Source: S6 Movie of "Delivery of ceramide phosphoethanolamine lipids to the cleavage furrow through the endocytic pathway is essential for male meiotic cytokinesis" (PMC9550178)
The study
The authors examine what CPE, made by the enzyme CPES, does in Drosophila spermatogenesis, using cpes null mutants, which lack CPE. They dissect testes, release cysts of spermatocytes into culture medium and film them live by spinning disk confocal microscopy.

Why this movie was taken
It is the mutant member of a set (control, cpes mutant, rescue) filmed during meiosis I with the same markers. It shows an intact cyst: interconnected spermatocytes wrapped by somatic cyst cells. Green: PLCδ-PH-EGFP (Tub-Gal4 driven), which binds PI(4,5)P2 at the plasma membrane. Red/orange: Feo-mCherry, a microtubule cross-linker that marks the central spindle in dividing cells and is nuclear in interphase cells. Single panel, 3D view of a z stack (about 80 slices, 0.5 µm apart); 33 frames, about 2 min apart, printed clock 0 to about 64 min. A scale bar is printed, but its value is hard to read.

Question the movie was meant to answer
Where are the PI(4,5)P2 reporter and Feo-mCherry during meiosis I in cpes mutant spermatocytes, and how do cell shape and the central spindle change over time?

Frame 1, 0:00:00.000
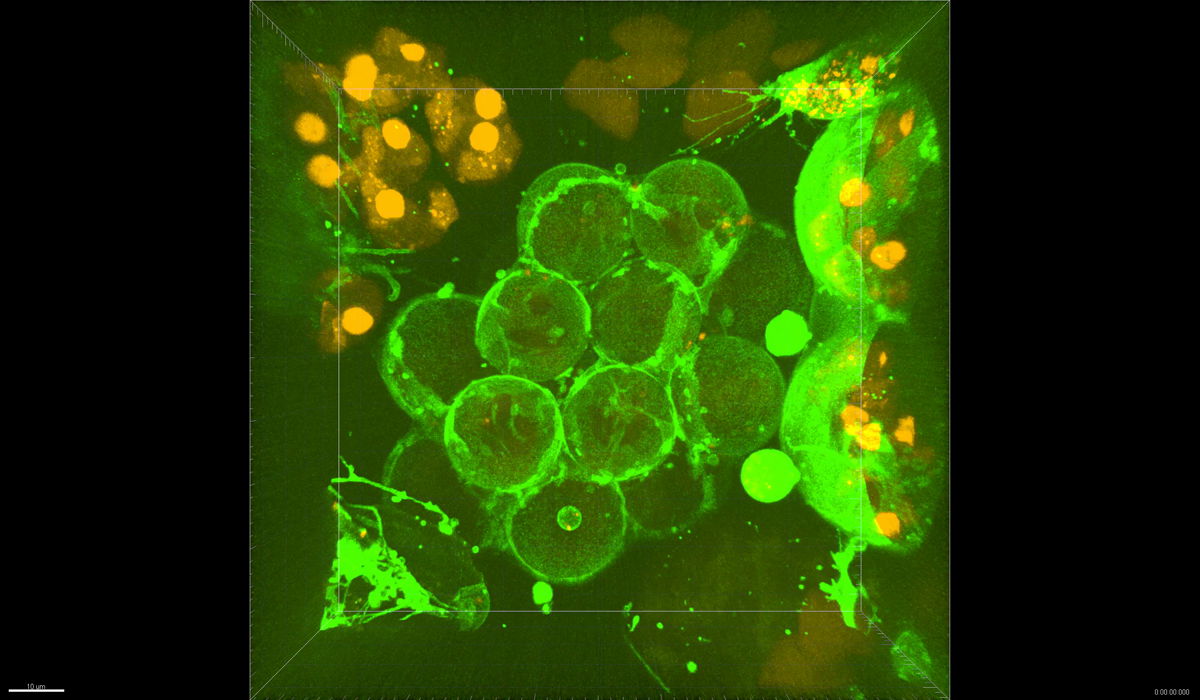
This is a *Drosophila* cyst of primary spermatocytes, sisters that normally number 16, stay joined by intercellular bridges and enter meiosis nearly in synchrony inside a wrapping of somatic cyst cells. In normal meiosis I, spindle microtubules separate the homologs, and antiparallel microtubules are then bundled into a central spindle by cross-linkers such as Feo. The central spindle helps position the contractile ring, while PI(4,5)P2 in the plasma membrane helps anchor the ring to the cortex. These mutant cells lack CPE, so the film tests whether furrow membrane and central spindle still work together without it.

About a dozen spermatocytes are visible, all still round and with no furrow. Feo-mCherry is only faint and diffuse in them, with no bright nucleus and no midzone band, whereas nearby cells, probably from other cysts, hold it in bright interphase nuclei. The cyst has therefore probably entered meiosis, its nuclei having released Feo, but has not reached anaphase. The PI(4,5)P2 reporter outlines each cell, with thicker patches at contacts where cyst cell membrane may contribute. Some cells also contain reporter-positive internal strands around darker zones, possibly membranes lining the spindle, and one holds a ring-like vesicle. Whether these reflect CPE loss cannot be judged without the control.

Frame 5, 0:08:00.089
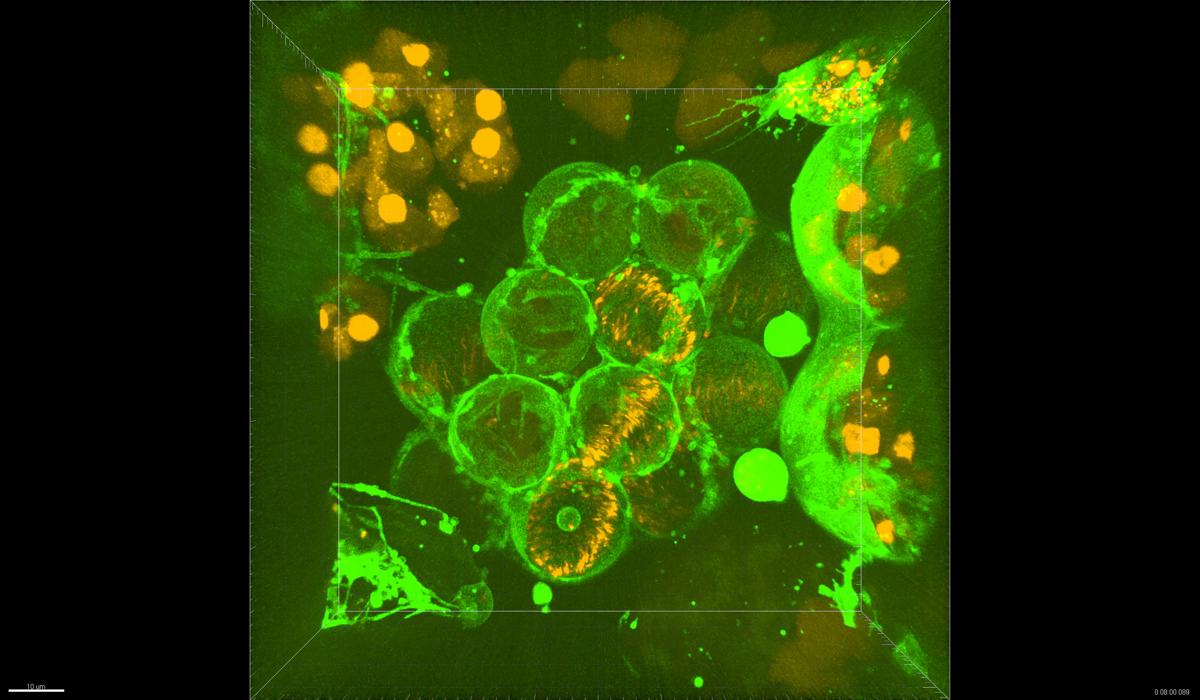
Several spermatocytes have probably entered anaphase and are building central spindles. Over about 4 minutes, Feo-mCherry goes from faint fibres to bright streaks, then gathers into a tighter midzone. In other dividing cells, falling Cdk1 activity lets this cross-linker family bind overlapping antiparallel microtubules, and the same switch probably acts here. The central cell shows the midzone side-on, as a band reaching the cortex on both sides with bundles running along the spindle axis. Two neighbours show Feo rings near the cortex around a dark centre, probably the same structure viewed nearly end-on, so the earliest strong bundles appear peripheral.

Several deeper cells show weaker streaks and others none, so the sisters are staggered by minutes, though depth may dim some. Every cell is still round, and the PI(4,5)P2 reporter shows no clear equatorial enrichment or ingression. Initial Feo recruitment and midzone assembly therefore proceed without CPE; whether a furrow follows is still open.

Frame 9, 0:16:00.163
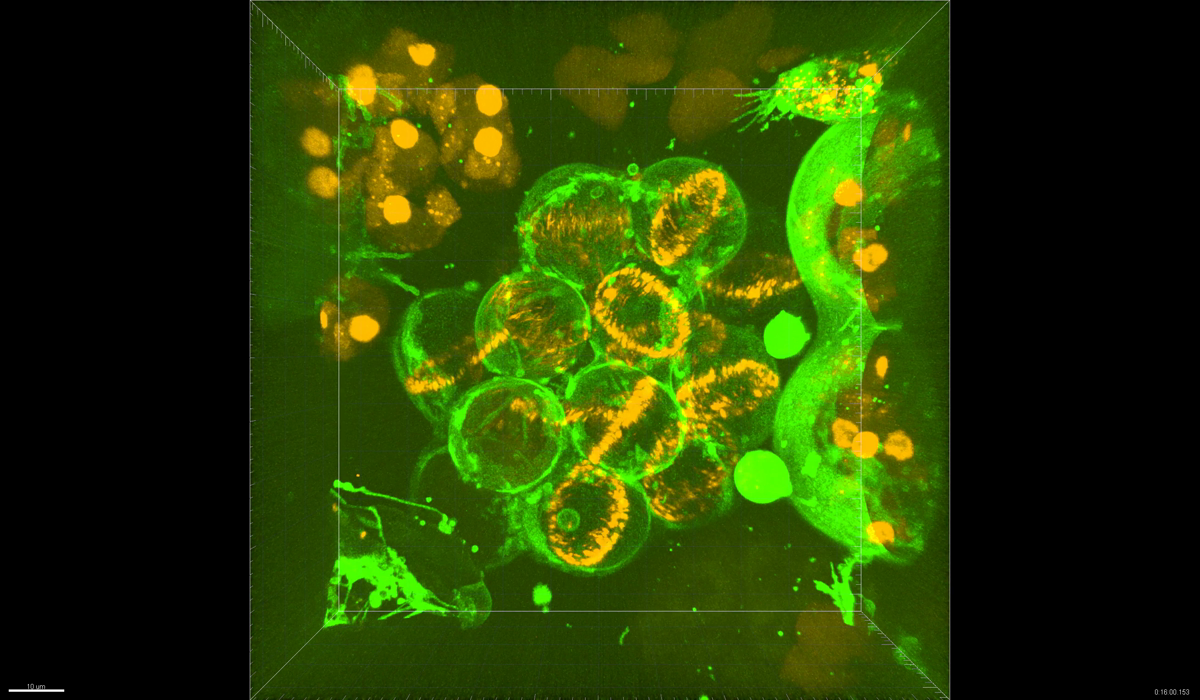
Midzone assembly has now spread through most of the cyst, each spermatocyte apparently running the same program on its own delay. The upper right sister shows the sequence best: Feo-mCherry appears on long, curved fibres, which within about 6 minutes gather into a tilted ring. This fits cross-linkers and motors concentrating Feo on antiparallel overlaps. Its neighbour and another superficial cell are only now forming bundles, so staggered anaphase onset, not just depth, explains their earlier lack of signal.

In the leading cells, streaks have merged into dense bands and rings, still mostly peripheral with sparse interiors. In normal spermatocytes, peripheral bundles contact the equatorial cortex and promote furrowing, and as ingression starts they coalesce with the interior bundles (PMC8870657). Here the central cell's band has met the cortex for at least 8 minutes, yet that cell remains round, with no clear equatorial PI(4,5)P2 enrichment. That is too early to call furrowing impaired: in the paper's control film, a midzone has narrowed by only about a tenth at this stage. Smaller-looking rings may be tilted. Bundling thus continues without CPE, and the test of the furrow is still to come.

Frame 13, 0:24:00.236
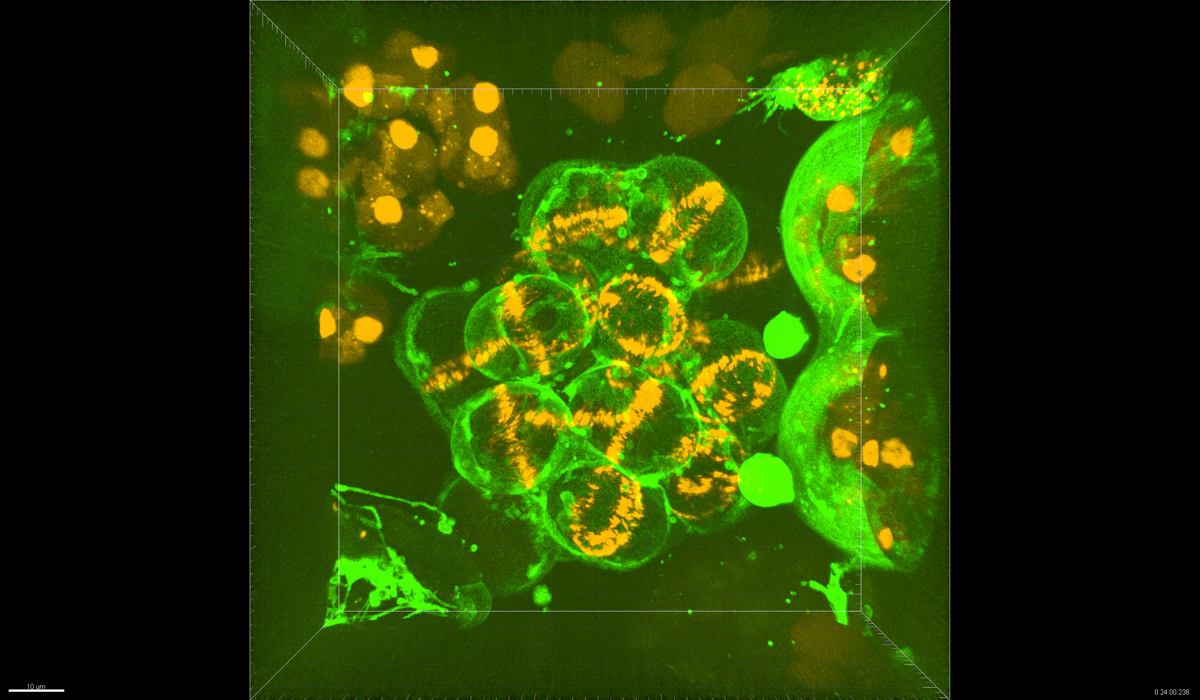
The later spermatocytes catch up, so nearly every visible sister now has a midzone. The upper left cell condenses its loose Feo-mCherry fibres into a compact band within about 2 to 4 minutes, and the two left-hand cells go from sparse curved fibres to peripheral bundles. Without CPE, antiparallel microtubules are therefore still bundled quickly.

In the leading cells, several Feo rings narrow modestly and break into coarser clumps. Some outlines are no longer quite round; the central cell is slightly longer along its spindle axis. This may be late anaphase elongation with the start of constriction, although tilt could account for part of the ring narrowing. If the rings are shrinking, the cortex has probably started to contract. Still, about 16 minutes after its midzone appeared, the central cell has no deep cleft and its band still spans about 17 µm, whereas a midzone of the same age in the control film has lost more than a third of its width. The PI(4,5)P2 reporter shows no clear equatorial band, but none stands out in the control film either, so its absence is not a sign of the mutation. Furrowing now looks slow; poor membrane ingression, or weak coupling of ring to membrane, is a plausible but untested cause.

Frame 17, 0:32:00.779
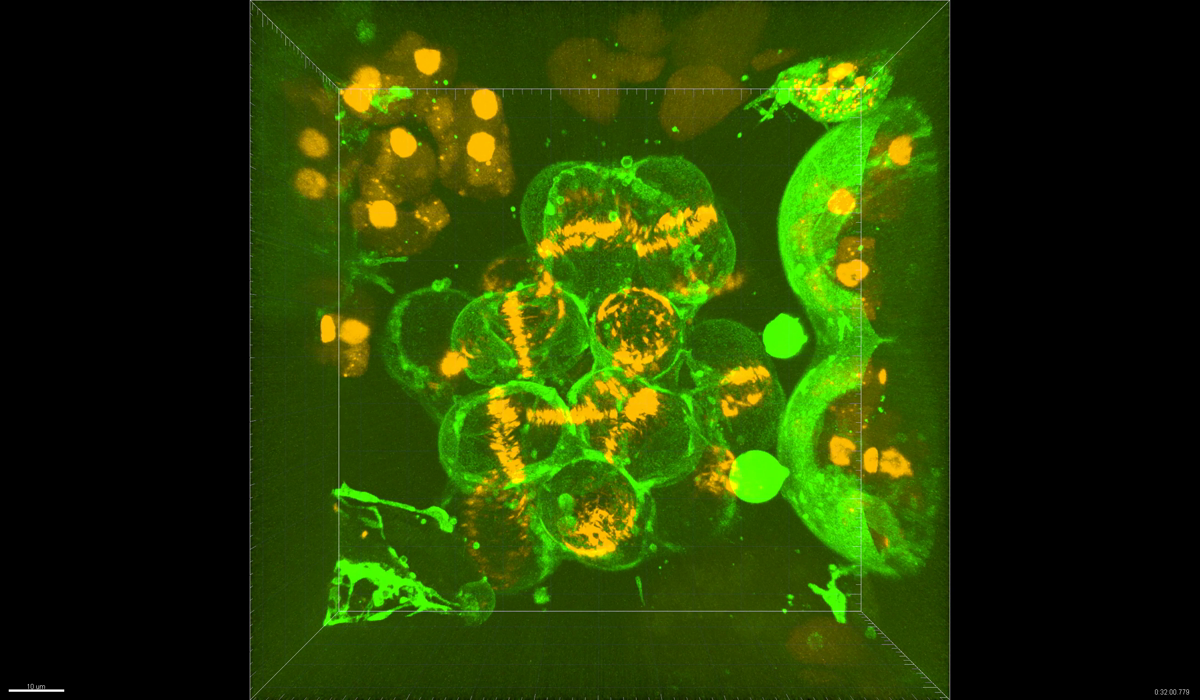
The sisters now diverge: a few probably constrict while most stall with a wide midzone. In the far-left spermatocyte, the Feo-mCherry band shortens steadily and then collapses to a compact spot, mostly in the last 2 minutes. The right-hand cell's ring shrinks to about two-thirds of its width, and its lower neighbour's ring also becomes a cluster. These changes exceed what slight tilt would give, so the cortex can probably contract without CPE, strengthening the case for a partial defect.

Elsewhere, midzones still span the cell. The lower-left, central and top cells lengthen or indent slightly at most, and the central band grows lopsided, clumping at one end. The end-on ring barely narrows as fragments appear inside it, and the bottom cell's ring becomes a tangled, off-centre patch. Bundles are thus reorganizing without being gathered inward by a furrow, possibly because the membrane fails to follow the ring; no equatorial PI(4,5)P2 band is evident. A late sister at the lower left is only now forming faint fibres.

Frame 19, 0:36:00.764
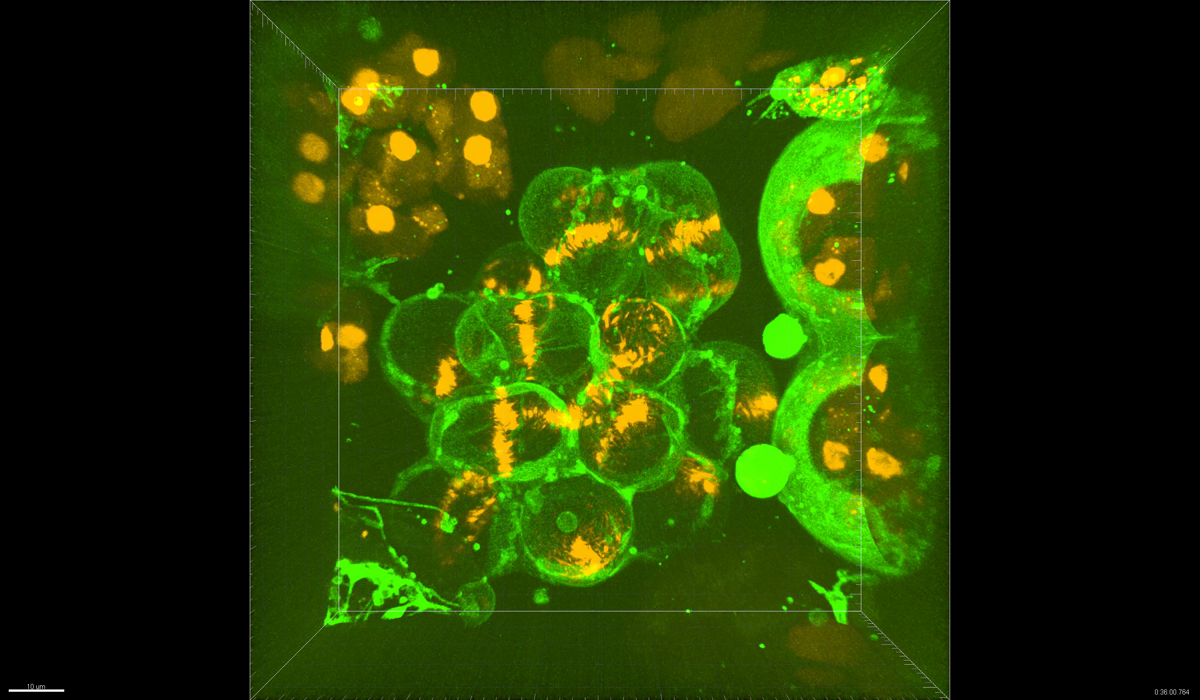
The dividing sisters are now elongating and indenting, but the furrows remain shallow. In the upper right spermatocyte, a notch in the outline deepens where the Feo-mCherry band meets the cortex, the clearest sign so far of equatorial ingression without CPE. The left neighbour's band shortens slightly. The lower-left and central cells become more oval along their spindle axes, as in late anaphase, while their midzones still span most of the cell. Spindle elongation thus outpaces constriction, probably because the cortex contracts weakly or the membrane follows poorly.

The far-left cell's compact Feo spot lengthens again into a band of about 8 µm, still less than half of the roughly 20 µm it spanned at 24 minutes. The right-hand ring is now one short band of similar length. Rotation can turn a ring into a band but does not shorten the long axis of a whole ring, so these midzones have probably truly compacted, unless part of the ring was lost. The end-on ring stays wide and fragmented. The bottom cell's patch tightens off-centre and sprouts fine radiating fibres, the first star-like midzone. The late lower-left sister has built denser bundles, so new midzones still assemble. The PI(4,5)P2 reporter shows no clear equatorial band.

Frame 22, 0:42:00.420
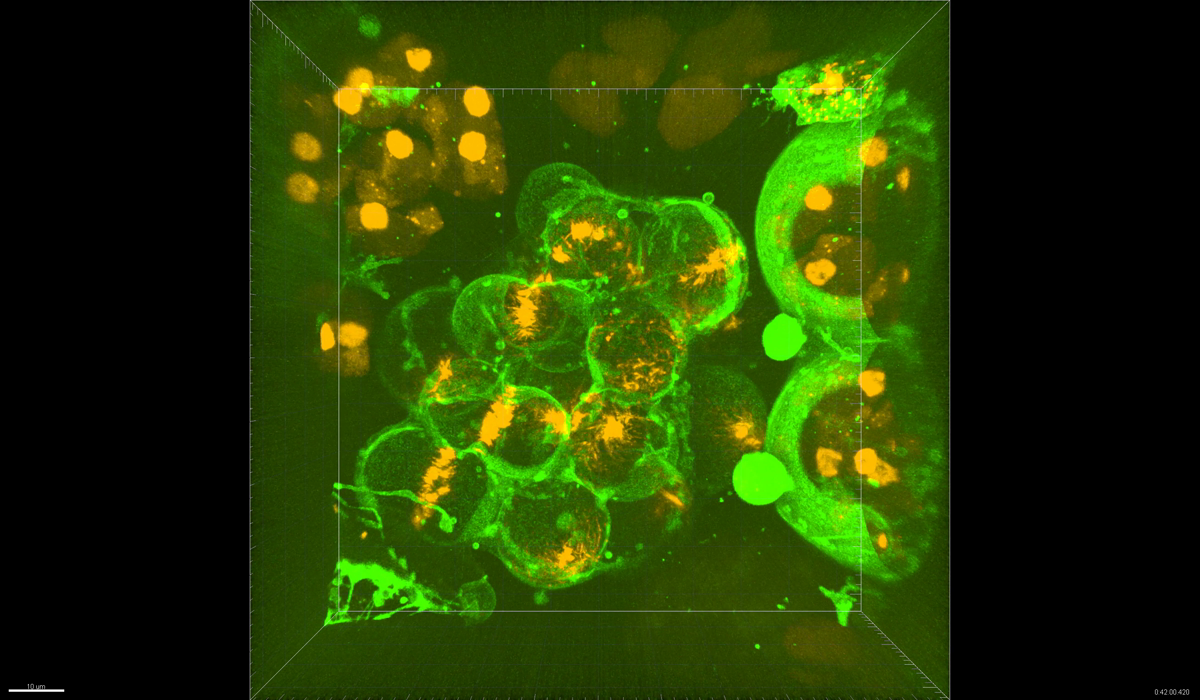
Furrows are now failing in one sister while they still deepen in others, and the first midzones are coming apart. In the upper right spermatocyte, the notch where the Feo-mCherry band met the cortex flattens over about 4 minutes, leaving a smooth, rounded outline with Feo splayed inward from one side. That ingression has probably regressed, although the cell also turns. In spermatocytes lacking COPII, furrows regress at about the time the contractile ring comes off the membrane (PMC11050551), and the same may be happening here. The lower-left cell instead gains a notch on one side, and the upper left outline dips where its band meets the cortex. The lower-left band shortens from about 17 to 12 µm, so this furrow is still drawing in.

In the far-right and central cells, Feo gathers into dense clusters with radiating fibres, joining the bottom cell; the far-right and lower-right clusters then dim. The end-on sister's wide ring breaks into thin, dim, scattered fibres without closing, so its midzone is being lost rather than gathered by a furrow. The late lower-left sister completes a ring, later seen side-on as a wide band of about 15 µm. PI(4,5)P2 still shows no convincing equatorial band.

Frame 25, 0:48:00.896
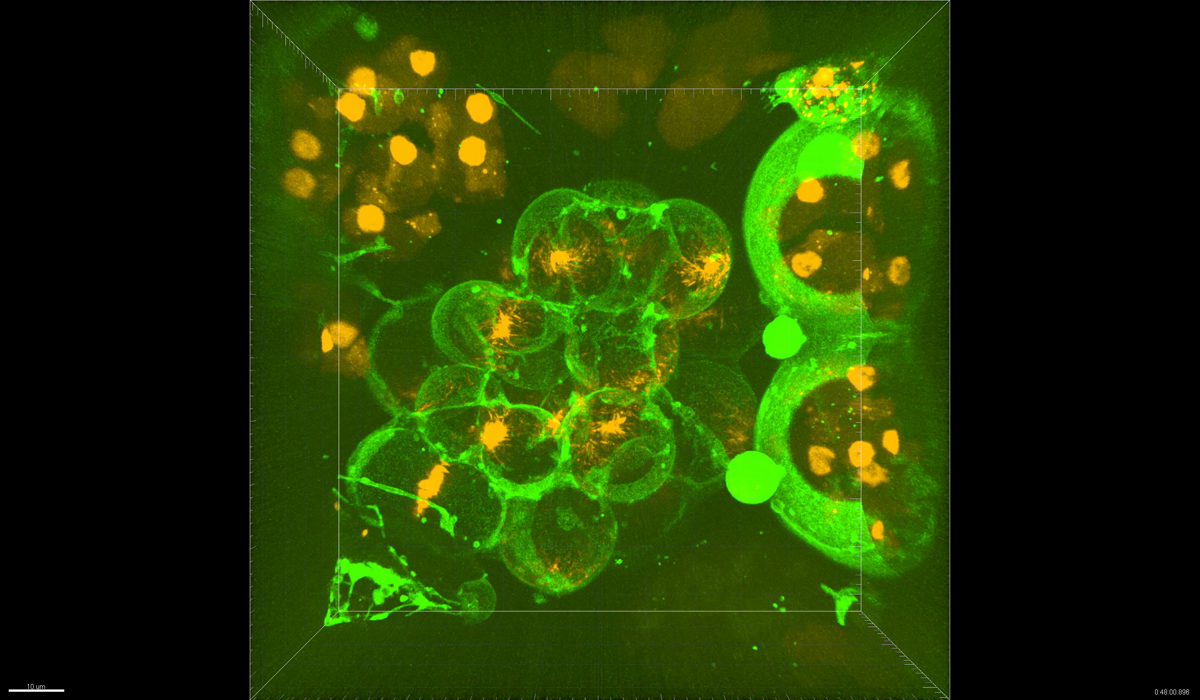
Midzones are compacting faster than the membrane draws in, but some furrows are real. In the late lower-left sister, the Feo-mCherry band turns briefly, then shortens from about 15 to 11 µm over 6 minutes. Its outline bends inward on one side, and the upper end of the band stays at the apex of that notch, so cortex and midzone are still coupled there. Its neighbour is also notched on one side, yet its Feo has tightened to about 7 µm within a waist of roughly 12 µm, so this midzone has shrunk away from the membrane. The upper left cell keeps a shallow dip beside its band.

In the central, upper left, top and upper right cells, Feo also gathers into dense clumps with radiating fibres. Motors may keep focusing bundles where membrane ingression lags; without a ring marker, the state of the contractile ring cannot be read here.

The end-on, bottom and far-right sisters lose most of their Feo fibres and the lower-right one loses all it had, probably midzone disassembly as they exit meiosis I undivided. The upper right notch has not returned, and PI(4,5)P2 shows no convincing equatorial band.

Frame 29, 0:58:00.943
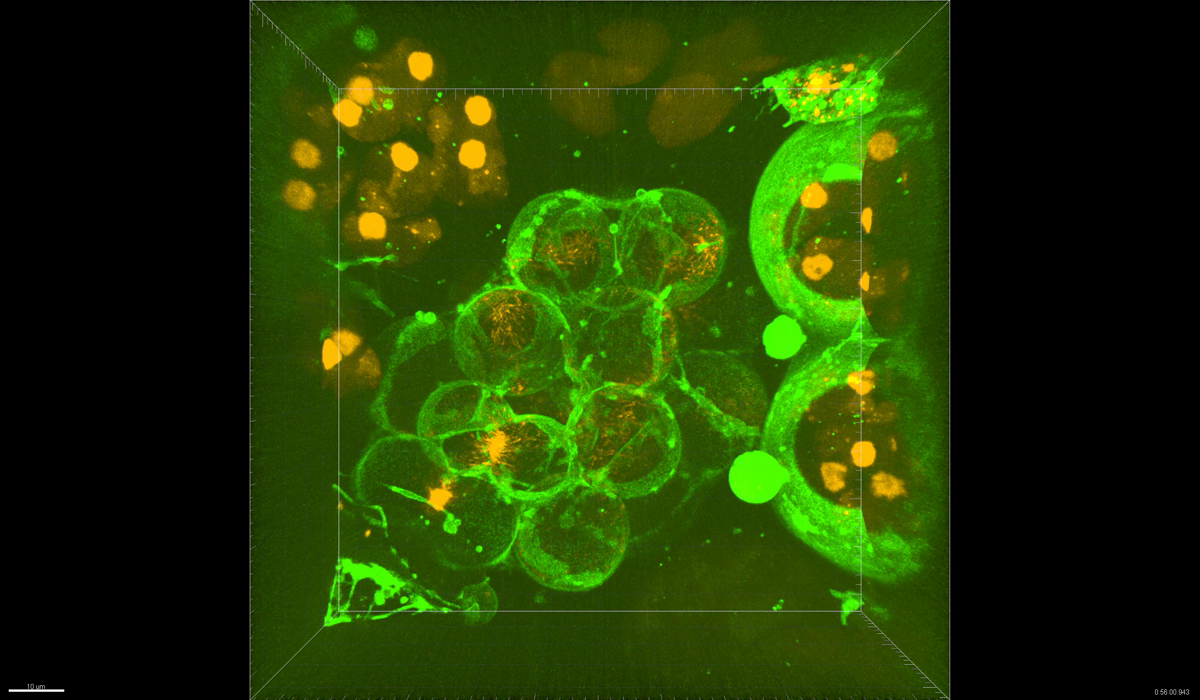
Most spermatocytes are now dismantling their central spindles without having divided. Over about 8 minutes (printed clock 0:56), the dense Feo-mCherry stars in the top, upper left and central cells loosen into dim, thin fibres, and the upper right cell's cluster also thins against its cortex. The upper left outline, which dipped beside its band, is round again, so that shallow furrow has probably relaxed. The bottom and far-right sisters lose nearly all remaining fibres. The star was therefore a passing stage in these cells, probably followed by loss of cross-linking and microtubule disassembly as they exit meiosis I.

The lower-left latecomer goes furthest toward dividing. Its outline becomes two-lobed, bent in where the midzone lies, while its Feo shortens from about 11 to 6 µm and sits at the notch. A furrow can thus ingress without CPE, at least partway. Its neighbour's star persists, only slightly looser.

No sister shows a bright Feo-filled nucleus, so a return to the interphase pattern is not yet visible. PI(4,5)P2-positive strands, including a straight one across the central cell, are probably internal membranes or underlying contacts; without matching indentation, they are not evidence of a furrow.

